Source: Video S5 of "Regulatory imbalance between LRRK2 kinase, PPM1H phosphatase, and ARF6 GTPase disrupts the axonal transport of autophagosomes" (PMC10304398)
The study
The authors use human iPSC-derived neurons to ask how the Parkinson's disease kinase LRRK2, which phosphorylates RAB GTPases, and proteins that act with or against it relate to the transport of organelles along axons.

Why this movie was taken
It looks at one axonal cargo, mitochondria, in neurons with normal or mutant LRRK2. Top strip: isogenic wild-type neuron (WT LRRK2). Bottom strip: neuron with the hyperactive LRRK2-p.R1441H mutation knocked in. Bright objects are mitochondria labelled with Mito-mEmerald, shown in greyscale. Each strip is a stretch of mid-axon, day 21 in culture, untreated, on a spinning disk confocal at 37 °C. One frame per second for 5 min; clock is min:s. Scale bar 10 µm. Coloured arrowheads were added by the authors to mark individual mitochondria. Which end faces the cell body is not labelled.

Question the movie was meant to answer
How do mitochondria behave along the axon over 5 min in each genotype, and does their movement differ between the two?

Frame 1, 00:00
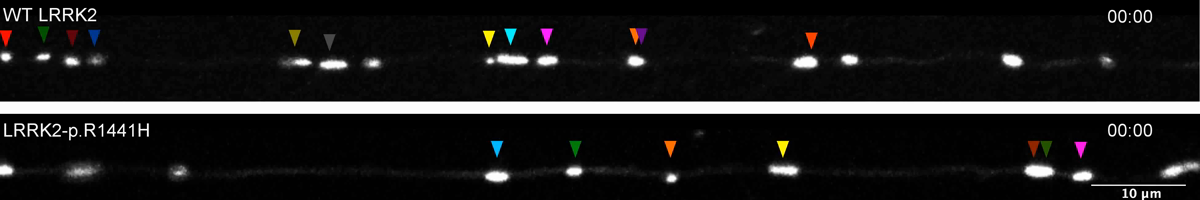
Mitochondria in these two human axons are short, separate organelles that can be parked or hauled along microtubules to supply ATP and buffer calcium far from the cell body. In other neurons, Miro and TRAK adaptors link them to kinesin-1 for outward runs and to dynein for return, while anchors such as syntaphilin hold many in place. Axonal microtubules point plus-end outward, but the cell body's side is unmarked here, so I cannot assign direction.

The experiment asks whether hyperactive LRRK2 disturbs this traffic. R1441H increases RAB phosphorylation, and phospho-RABs can recruit motor adaptors such as JIP4 to membranes. Mitochondria rely largely on Miro–TRAK, so they may test whether any defect is cargo-selective, although LRRK2 has also been linked to Miro.

At time zero, Mito-mEmerald shows compact mitochondria, mostly one to three micrometres long, scattered along both axons with long empty stretches between them. The wild-type stretch holds roughly fifteen resolvable bodies and the mutant about ten, too small a sample to infer altered mitochondrial content. Paired arrowheads over single bodies in both axons suggest overlapping mitochondria that may later separate. Neither axon shows obvious swelling or a mitochondrial pile-up, but one frame cannot distinguish anchored mitochondria from moving ones.

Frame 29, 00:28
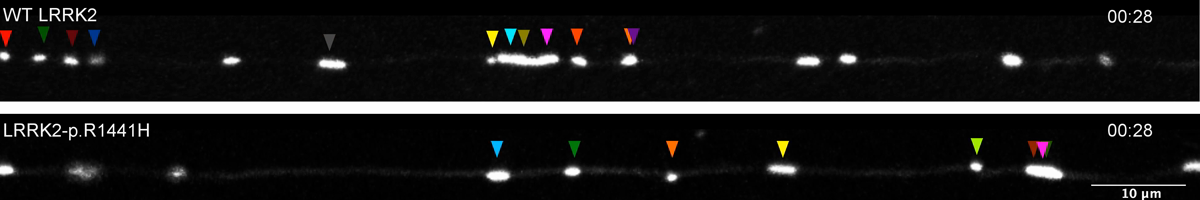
Motors are hauling a minority of mitochondria through both axons while most stay parked, probably tethered or with their motors disengaged. In the wild-type axon, one mitochondrion runs about 24 µm (~0.9 µm/s) past a parked neighbour and into a cluster, while another covers a similar distance the opposite way, slowing as it crosses a parked pair. An unmarked third also heads in this second direction: it meets the first mover on top of that parked neighbour at about 00:04, emerges on the far side, lingers there until about 00:20, then runs on. Traffic is therefore bidirectional, and these speeds fit kinesin or dynein haulage rather than diffusion. Movers emerge beyond their neighbours, so temporary overlap most likely means passing on nearby microtubules, not lasting fusion. The wild-type pair briefly separates and rejoins, supporting the earlier overlap reading.

In the R1441H axon, a small mitochondrion appears at about 00:16 and passes a parked group at roughly 1.8 µm/s, while a neighbour creeps about 3 µm and joins that group. The mutation evidently does not abolish fast transport here, but so few runs cannot establish a genotype difference.

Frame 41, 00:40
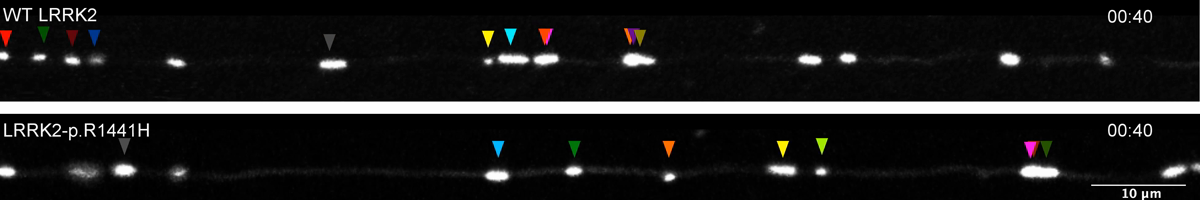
Motors in both axons are hauling single mitochondria past parked ones, and the variable speeds suggest their engagement is being tuned along the way. In the wild-type axon, the run that had reached the cluster continues out the far side, about 12 µm in 12 s with a brief slowdown, and its leading end now emerges beyond the parked pair. On leaving the cluster it crosses an oncoming mitochondrion, which pauses beside a parked one and then overlaps it. This crossing supports passing on separate microtubules over lasting fusion.

In the R1441H axon, the small mitochondrion creeps at about 0.5 µm/s for 6 s, bursts to nearly 3 µm/s, then slows near a parked neighbour. Motor pausing, opposing motors or a transient tether could explain the slow phase. A second mitochondrion enters moving the opposite way at about 1.4 µm/s and clears a stationary one, so mutant traffic is also bidirectional. Most other mitochondria hold position, and no genotype difference is evident yet.

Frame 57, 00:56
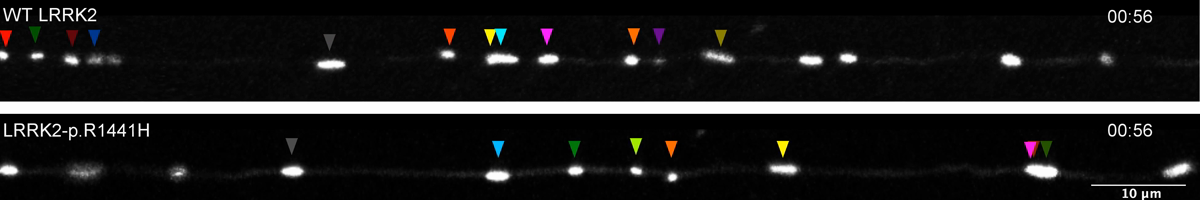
Motors are switching between steady running, stalling and brief backtracking, and all three behaviours appear within 16 s. In the wild-type axon, the mitochondrion that overlapped the parked pair separates and travels about 9 µm, slowing midway and then speeding up; its dimming probably reflects leaving the focal plane. The oncoming one threads through the cluster at up to about 1.2 µm/s, then halts for at least 5 s in an otherwise empty stretch, so stopping does not require a neighbouring mitochondrion. A faint small mitochondrion emerges from the parked one as the interval ends, either a hidden neighbour or a fission product.

In the R1441H axon, the small mitochondrion runs at 2–2.6 µm/s, reaches a parked one, backs up about 1 µm, then passes it. This could be opposing motors briefly winning or a local obstruction. An unmarked wild-type mitochondrion also backtracks slightly, so reversals are not mutant-specific. The mutant's opposite-direction mitochondrion covers about 18 µm with little interruption, passing a parked one, showing that processive haulage persists.

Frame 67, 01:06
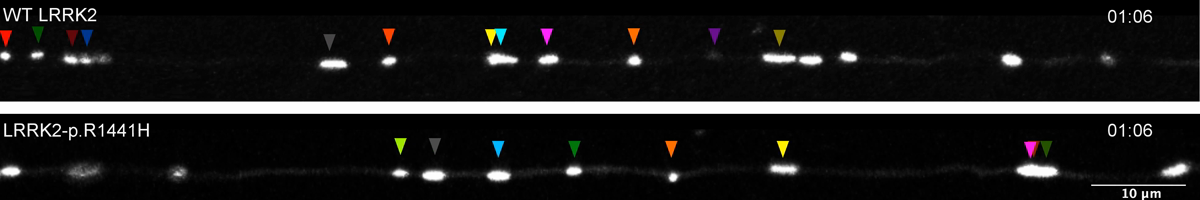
Motors in both axons are restarting paused mitochondria and sustaining long runs, so these pauses are reversible. In the wild-type axon, the mitochondrion that had halted in an empty stretch stays nearly still until about 01:01, then resumes in its original direction at roughly 1.2 µm/s. Its motors probably re-engaged or a temporary tether released. The faint mitochondrion first slips about 1 µm back toward its parked neighbour, then departs at about 0.9 µm/s; fission versus a hidden neighbour remains unresolved. The elongated mitochondrion moves on at about 0.6 µm/s to the edge of a parked one, brightening as it goes, which supports the earlier focal-plane reading.

In the R1441H axon, the small mitochondrion covers about 25 µm in 10 s, passing two parked ones, while the opposite-direction one advances about 15 µm. They cross near 01:05 without lasting delay, probably on separate tracks. Fast bidirectional haulage thus persists in this mutant axon, but it rests on just two movers.

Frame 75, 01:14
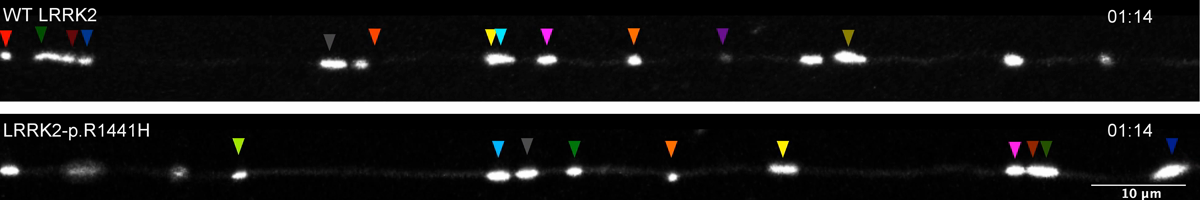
Parked mitochondria slow passing traffic in both axons, yet motors still carry most movers past them. In the wild-type axon, the elongated mitochondrion passes its parked neighbour at about 1.4 µm/s, leaving that neighbour unmoved and of similar length, so lasting fusion is unlikely. It then stops overlapping the next one, at least briefly. The opposite-direction mitochondrion stalls for about 6 s in clear axon before jumping 1–2 µm, consistent with transient motor disengagement or tethering. An elongated body emerges from the far cluster toward a parked mitochondrion, possibly the unmarked mover that had joined it.

In the R1441H axon, the small mitochondrion pauses for about a second but averages roughly 2 µm/s. Its opposite number slows from 1.6 to 0.6 µm/s while overlapping a parked one, then speeds up beyond it. One overlapping mitochondrion slides about 1.5 µm away from its group, and a new one enters and overlaps another parked body. Mutant traffic no longer rests on two movers, but track-to-track variation still precludes a genotype comparison.

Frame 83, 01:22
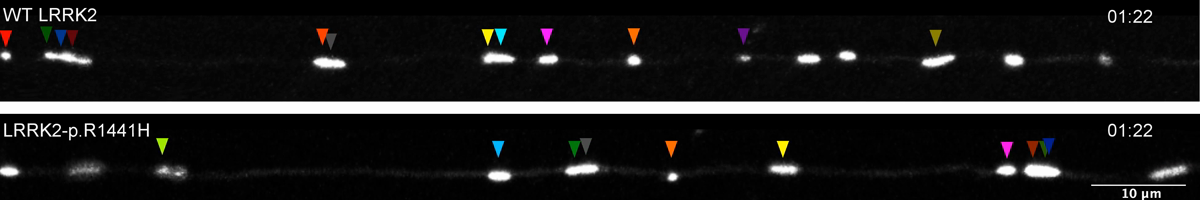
Encounters with parked mitochondria are holding up movers in both axons, but for seconds rather than permanently. In the wild-type axon, a small mitochondrion runs into a parked one, stays in contact or hidden by it for about 6 s, and begins to protrude from the far side only by 01:22. The elongated mitochondrion had a shorter stop: it frees itself by 01:17 and then runs at about 1.2 µm/s, keeping its length while the neighbour it left stays compact and still. This supports passing over lasting fusion. A faint mitochondrion holds still, then advances by about 2 µm.

In the R1441H axon, a mover travelling at about 2.2 µm/s stalls for roughly 4 s at a dim parked mitochondrion before starting to emerge beyond it. The opposite-direction mover that had just cleared one resident advances about 6 µm and slides across the next. The newcomer runs at 1.4–1.8 µm/s into a cluster, as one cluster member shifts about 1 µm away, perhaps coincidentally. Crowding, shared tethers or switching tracks could all cause such delays, which look similar in the two genotypes.

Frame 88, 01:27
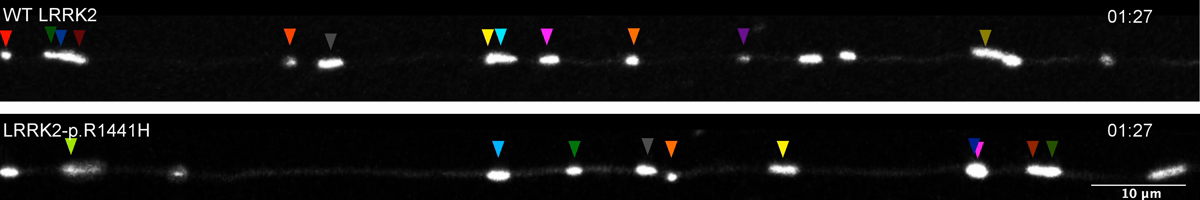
Motors pull overlapped mitochondria clear of parked partners in both axons, and one previously slow mutant mitochondrion is now clearly being transported. In the R1441H axon, the newcomer threads through the cluster at about 1.6 µm/s, leaving two members in place. The member that had shifted away keeps creeping the same way at about 0.6 µm/s even before being overlapped. The newcomer draws level, and the two move on together as one compact body. They could be sharing a track bundle or be briefly tethered; fusion is not shown. Far along the same axon, the stalled mover frees itself, bursts to nearly 3 µm/s, then slows across a diffuse parked neighbour, while another leaves its parked partner at roughly 1.3 µm/s.

In the wild-type axon, the small mitochondrion leaves its parked neighbour haltingly. The elongated one runs at about 1.3 µm/s, then stops on contact with a parked body. The faint one advances nearly 2 µm, turns at about 01:25 and is back where it started, suggesting opposing motors or an elastic tether.

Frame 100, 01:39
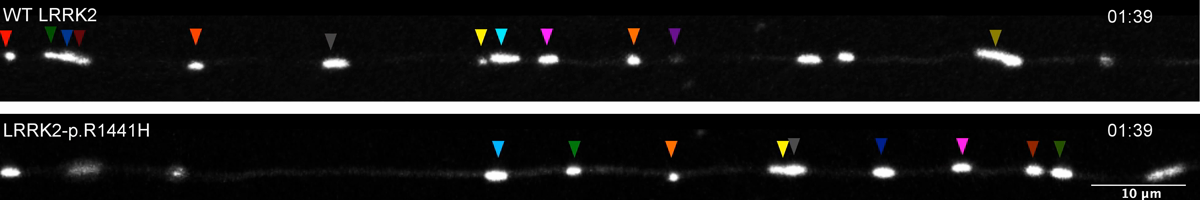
Motors pull apart the two R1441H mitochondria that had travelled together, so their merger was contact or overlap rather than lasting fusion. The newcomer draws about 2 µm ahead by 01:29, stalls in contact for roughly 4 s, then runs at 1.2–1.4 µm/s; its partner only creeps about 1.5 µm. A lingering tether or obstruction could explain the stall. An opposite-direction mitochondrion slides past a small parked one, speeds up from 0.7 to about 1.8 µm/s, and overlaps the next parked body, leaving the first in place. From 01:38 one member of the parked group, still since the start, slides off and separates from its companion.

In the wild-type axon, the small mitochondrion covers about 10 µm at 1.0–1.4 µm/s, then halts in empty axon from 01:35. The faint one has truly reversed: it travels about 7 µm back toward the resident it came from, with one brief slip, so a change of dominant motor fits better than a recoil. The elongated one stays overlapped with its parked neighbour throughout, so such holds can outlast the seconds seen earlier. A tiny body emerges from a parked pair; fission or a hidden neighbour is possible.

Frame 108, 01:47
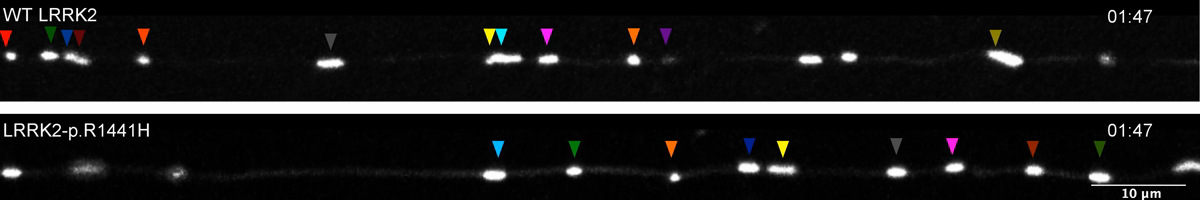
Opposing motors haul two R1441H mitochondria through each other, and neither is captured. The newcomer and the opposite-direction mitochondrion, which has left its parked partner, merge into one body at 01:42. Both slow to roughly 0.5–0.7 µm/s for about a second, then emerge as separate bodies and keep their headings. Over the 8 s they average about 1.8 and 1.4 µm/s, so the contact is best explained by passing on neighbouring microtubules. The newcomer then slides over the parked body without displacing it. The former group member keeps moving off at about 0.5 µm/s, showing that long-parked mitochondria can be remobilised, probably by tether release or motor engagement.

In the wild-type axon, the halted small mitochondrion stirs, then from about 01:42 resumes its original course, reaching at least 1.4 µm/s. The tiny body retreats into its parked pair, which favours a loosely held neighbour but does not rule out fission followed by re-fusion. The faint one continues nearly 2 µm toward the resident it came from, lingers, then turns away from it again.

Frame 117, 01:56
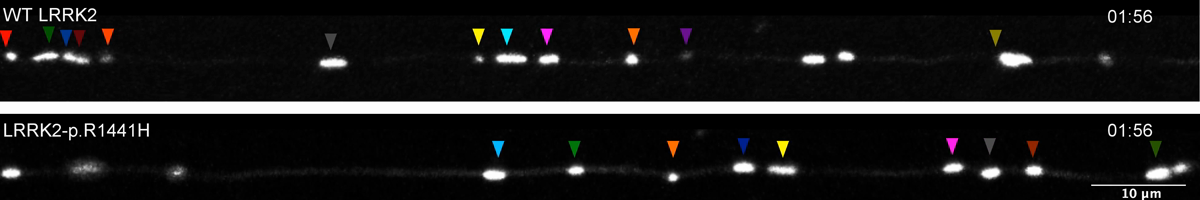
Motors are pulling on both free and partly held mitochondria in both axons. In the wild-type axon, a resting body lengthens from about 2 to 3 µm, touches its neighbour near 01:52, then draws back while staying longer than before. At full length it looks two-lobed, so two overlapped mitochondria sliding apart fit as well as one organelle stretched by a tug at one end; exchange of contents at contact is not shown. Another mitochondrion runs at about 1 µm/s until 01:50, dims and nearly stalls in clear axon. The tiny body re-emerges from its parked pair and moves about 1 µm clear, again favouring a loosely held neighbour. The faint one moves about 2 µm further from its old resident, mostly in two short steps.

In the R1441H axon, one mitochondrion slows to 0.7–0.8 µm/s approaching a parked one, overlaps it around 01:53 and emerges at about 1.5 µm/s, leaving it in place. The newcomer, having crossed a resident, rests just beyond it throughout. Another travels steadily at about 0.7 µm/s and overlaps an elongated mitochondrion that had shifted toward it; passage or fusion remains undecided. Parked partners still delay rather than trap mutant traffic.

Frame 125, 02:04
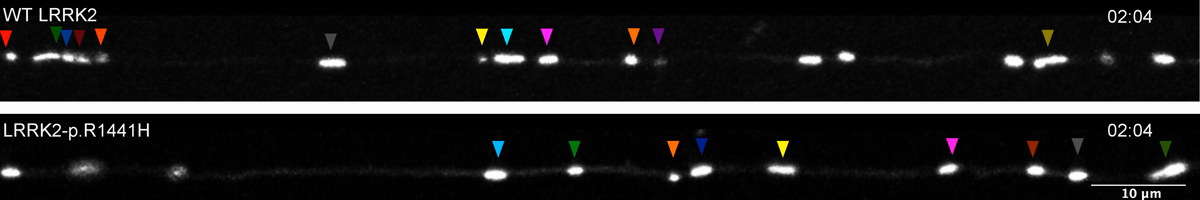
Motors in the R1441H axon again carry cargo past a parked mitochondrion without capture. One mover approaches at about 1.5 µm/s, overlaps it by 01:59, drags across at roughly 1 µm/s and is clear by 02:01, leaving it in place before slowing. The resting newcomer restarts, accelerates to about 1.5 µm/s or more, then stops from 02:00 with about 1.5 µm of clear axon between it and the next visible mitochondrion. A local anchor or motor disengagement fits better than collision. Near the edge, two bodies become one and stay joined, so fusion or overlap remains open.

In the wild-type axon, an elongated mitochondrion slides clear of a compact one, then also halts. The small one that stalled earlier barely moves. The faint wanderer drifts about 1 µm outward, reverses near 01:59 and runs back about 4 µm, consistent with a switch in the dominant motor. The lengthened body and the tiny one each shift about 1 µm toward neighbours and recoil, as loosely tethered organelles might. Another mitochondrion enters at about 1.4 µm/s. Stops and restarts still occur in both genotypes.

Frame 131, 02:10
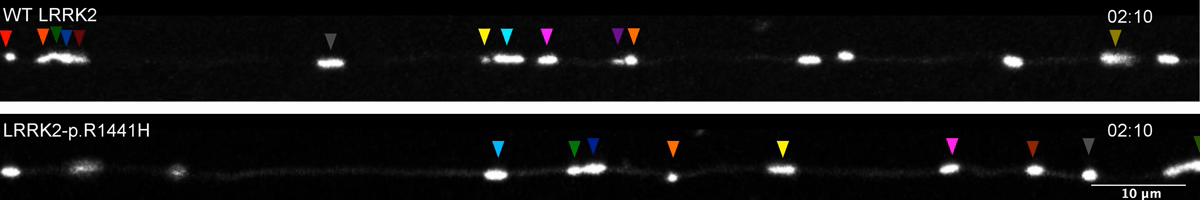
Motors restart halted mitochondria in both axons, each in its earlier direction, so these stops are reversible pauses. In the R1441H axon, the one that had stopped about 1.5 µm short of its neighbour moves off by 02:05, reaches roughly 2.6 µm/s and slows to about 1.3 µm/s while overlapping that small parked body. It clears it by 02:08, leaving it in place, then speeds up until it touches the next. This supports a released tether or motor re-engagement over a physical block. Near the edge, the joined body lengthens: its front advances while its rear holds until about 02:08, then follows. Two mitochondria sliding apart while still linked, or one fused organelle stretching, would both fit.

In the wild-type axon, the elongated mitochondrion resumes at 1.2–1.6 µm/s and overlaps a faint neighbour, its own dimming probably marking an out-of-focus bend. A faint one crosses a parked body after a 2–3 s delay. Another enters the cluster; a body protruding beyond by 02:10 may be it, or a displaced cluster member.

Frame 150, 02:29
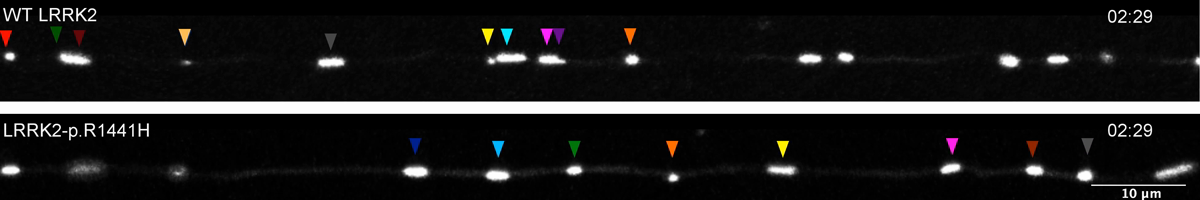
Opposing motors again carry mitochondria through one another in the wild-type axon. The elongated one runs at about 1.4 µm/s, merges with an oncoming one at 02:13 and leaves the field. The oncoming one separates, blurs in the same stretch where the elongated one had, supporting an out-of-focus bend there, then sharpens, bursts past the faint neighbour at 2–3 µm/s and halts in clear axon from 02:22. The body protruding from the cluster departs at roughly 1.3 µm/s, favouring a through-passing mover. A tiny mitochondrion enters the opposite way by 02:16, crosses that cluster in about 5 s and runs on at 1.3 µm/s. The faint one slows from 0.7 to about 0.3 µm/s nearing a parked mitochondrion, overlaps it and partly backs out, suggesting weak or opposed motors.

In the R1441H axon, a mover at about 2 µm/s slides across a parked mitochondrion, hangs in contact on its far side until 02:23, then escapes haltingly, backing up nearly 2 µm near 02:27; its partner is unmoved. Another rests in clear axon throughout. Near the edge, one elongated body remains and shifts back about 2 µm once its marked companion is gone, favouring overlap over lasting fusion, though their separation occurred out of view.

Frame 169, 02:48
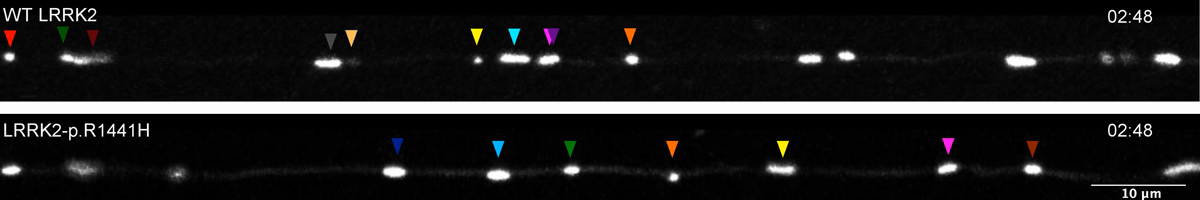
Motors release a long-resting mitochondrion in the R1441H axon, while a faint wild-type one reverses course in open axon. In the R1441H axon, the mitochondrion that rested through the last interval rocks by 1–2 µm until about 02:36, then runs at roughly 1.3 µm/s past the elongated body and out of view. Even a pause of some half a minute is therefore reversible. The mover that had escaped its parked partner stops in clear axon by 02:30 and then shifts about 2 µm; most others stay parked.

In the wild-type axon, the tiny newcomer that crossed the cluster runs at about 1.1 µm/s, pauses near 02:35–02:38, dims, then passes a parked mitochondrion by 02:48, leaving it in place. The faint one that had partly backed out of a parked mitochondrion runs nearly 4 µm clear by 02:35, then returns at a similar 0.8–0.9 µm/s, which fits a switch of dominant motor better than a short tether. The one that had halted in clear axon slides toward its parked neighbour, springs back, then joins it by 02:42; fusion or overlap is open. A small mitochondrion enters haltingly from the edge, followed by a larger one. Pausing and restarting remain common to both genotypes.

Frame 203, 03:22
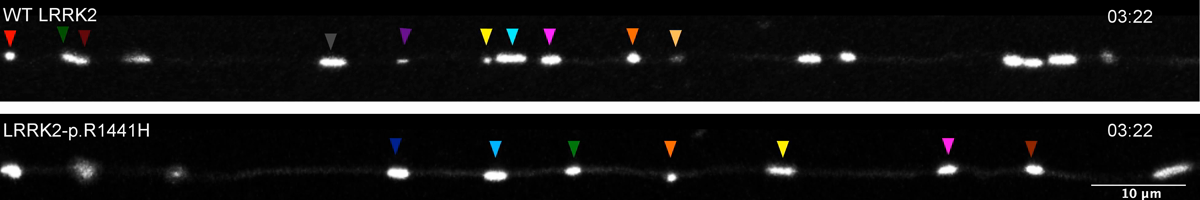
Opposing motors carry two small wild-type mitochondria through each other in a crowded stretch, but the encounter costs them different amounts of time. One averages about 1 µm/s over roughly 35 µm, slowing to 0.6–0.7 µm/s as it crosses the parked group. The other leaves a parked partner at a similar speed, lingers beside two parked bodies from about 02:54 to 03:11, then escapes in its original direction. They swap places between 02:59 and 03:05; a temporary tether or motor disengagement could explain the longer hold.

Elsewhere in this axon, a large mitochondrion travels about 11 µm, overtakes a small one stalled by a dim resident, crosses that resident and docks beside the two that had joined. Their two lobes show again, favouring apposed neighbours over fusion. From the far cluster a blurred, elongated mitochondrion emerges and creeps about 4 µm, sharpening by 03:22, so motors can also move a mitochondrion very slowly.

In the R1441H axon, no long run appears. The elongated edge mitochondrion rocks 2–3 µm back and forth, suggesting opposed motors or an elastic tether. Earlier fast runs make this lull insufficient evidence of a transport defect.

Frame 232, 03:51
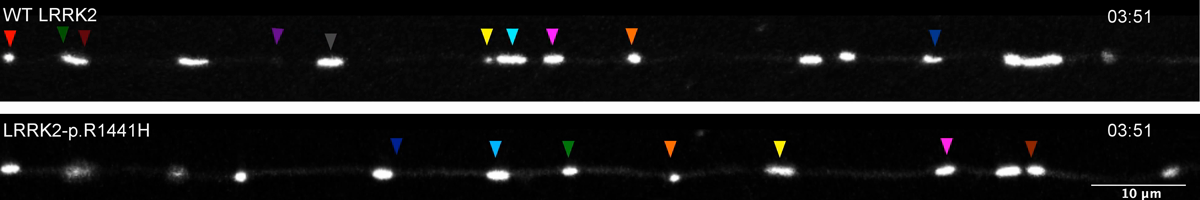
Motors renew fast transport in the R1441H axon, which weakens any reading of the preceding lull as stalled traffic. The elongated edge body separates into two by 03:41. One travels at about 1.7 µm/s, slides across a parked mitochondrion at roughly 1 µm/s and leaves it in place; fission or separation of overlapped neighbours would both fit. A small mitochondrion leaves another parked one in the opposite direction, crosses one diffuse resident at about 1.2 µm/s, almost stops for 5 s before the next, then passes it and speeds up. It blurs beside them, so they are probably out of focus rather than swollen. A mitochondrion resting in open axon jerks about 2 µm near 03:27 and creeps back, as a loosely tethered one might.

In the wild-type axon, one faint mitochondrion stops about 2 µm short of a parked one, drifts slightly back, then passes it after about 12 s, reaching about 1.4 µm/s. Another crosses two parked mitochondria the opposite way at 0.7–1.4 µm/s and meets a compact one that left the large cluster at 03:43; they overlap at 03:49–03:51. The docked large mitochondrion slides onto its neighbour, shortening the group by over 1 µm, which favours overlap. The elongated creeper covers another 5 µm.

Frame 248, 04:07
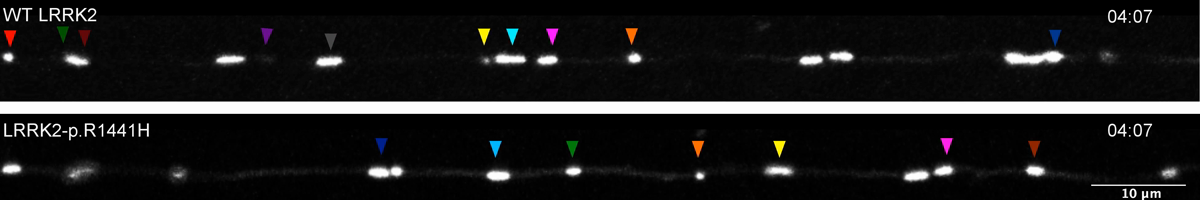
Opposing motors carry two wild-type mitochondria out of what had looked like one body, each at roughly 1.2–1.4 µm/s and on its earlier heading. The faint one reaches the large cluster by 03:56–03:59 and is lost within it. The compact one overlaps a parked mitochondrion by 03:57, pokes in and out of its far side from 04:04, and has crossed onto the next resident as the interval ends, so it passed rather than fused. The elongated creeper covers about 4 µm more and gathers speed, which suggests gradual motor engagement.

In the R1441H axon, a mitochondrion slips about 1 µm into contact with a neighbour, reverses after 03:56 and runs about 11 µm at 1 µm/s. It overlaps a parked one from about 04:02 and separates by 04:07, its partner unmoved. A small one advances the opposite way at 0.5–1.7 µm/s, slows on contact with a loosely held resident and emerges beyond it. That resident had jerked back over 3 µm by 03:54 and was already creeping forward before contact, so the encounter need not have pushed it. A tiny mitochondrion parked since the start moves off from about 04:02, covering nearly 3 µm. Reversal, passage and remobilisation persist in the mutant.

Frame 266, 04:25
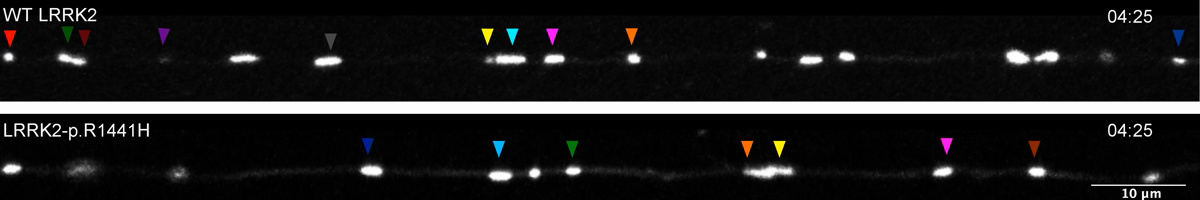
Motors pull apparently merged mitochondria out again in both axons, so overlap or docking now explains these mergers better than lasting fusion. In the wild-type axon, a faint mitochondrion exits the large cluster, passes a dim resident, reaches about 2 µm/s and halts from 04:19. The compact one emerges from its second parked body by 04:13, slows, then slips back about 1 µm. Another faint one waits beside the elongated creeper, then runs past it at about 1.6 µm/s. The cluster splits by 04:25; with several mitochondria docked there, neighbours sliding apart are more likely than fission.

In the R1441H axon, a small mitochondrion crosses a resident at 1.2–1.4 µm/s, then stops in clear axon. The loosely held resident it left recoils about 1–2 µm, as it had done earlier with no mover present, so its own tether or motors are enough to explain this. Opposite it, a larger one runs at 0.6–1.2 µm/s, overlaps a parked body and emerges, meeting the tiny mitochondrion, which had run about 5 µm after its long rest and stalled before contact. Pausing and passage persist in both genotypes.

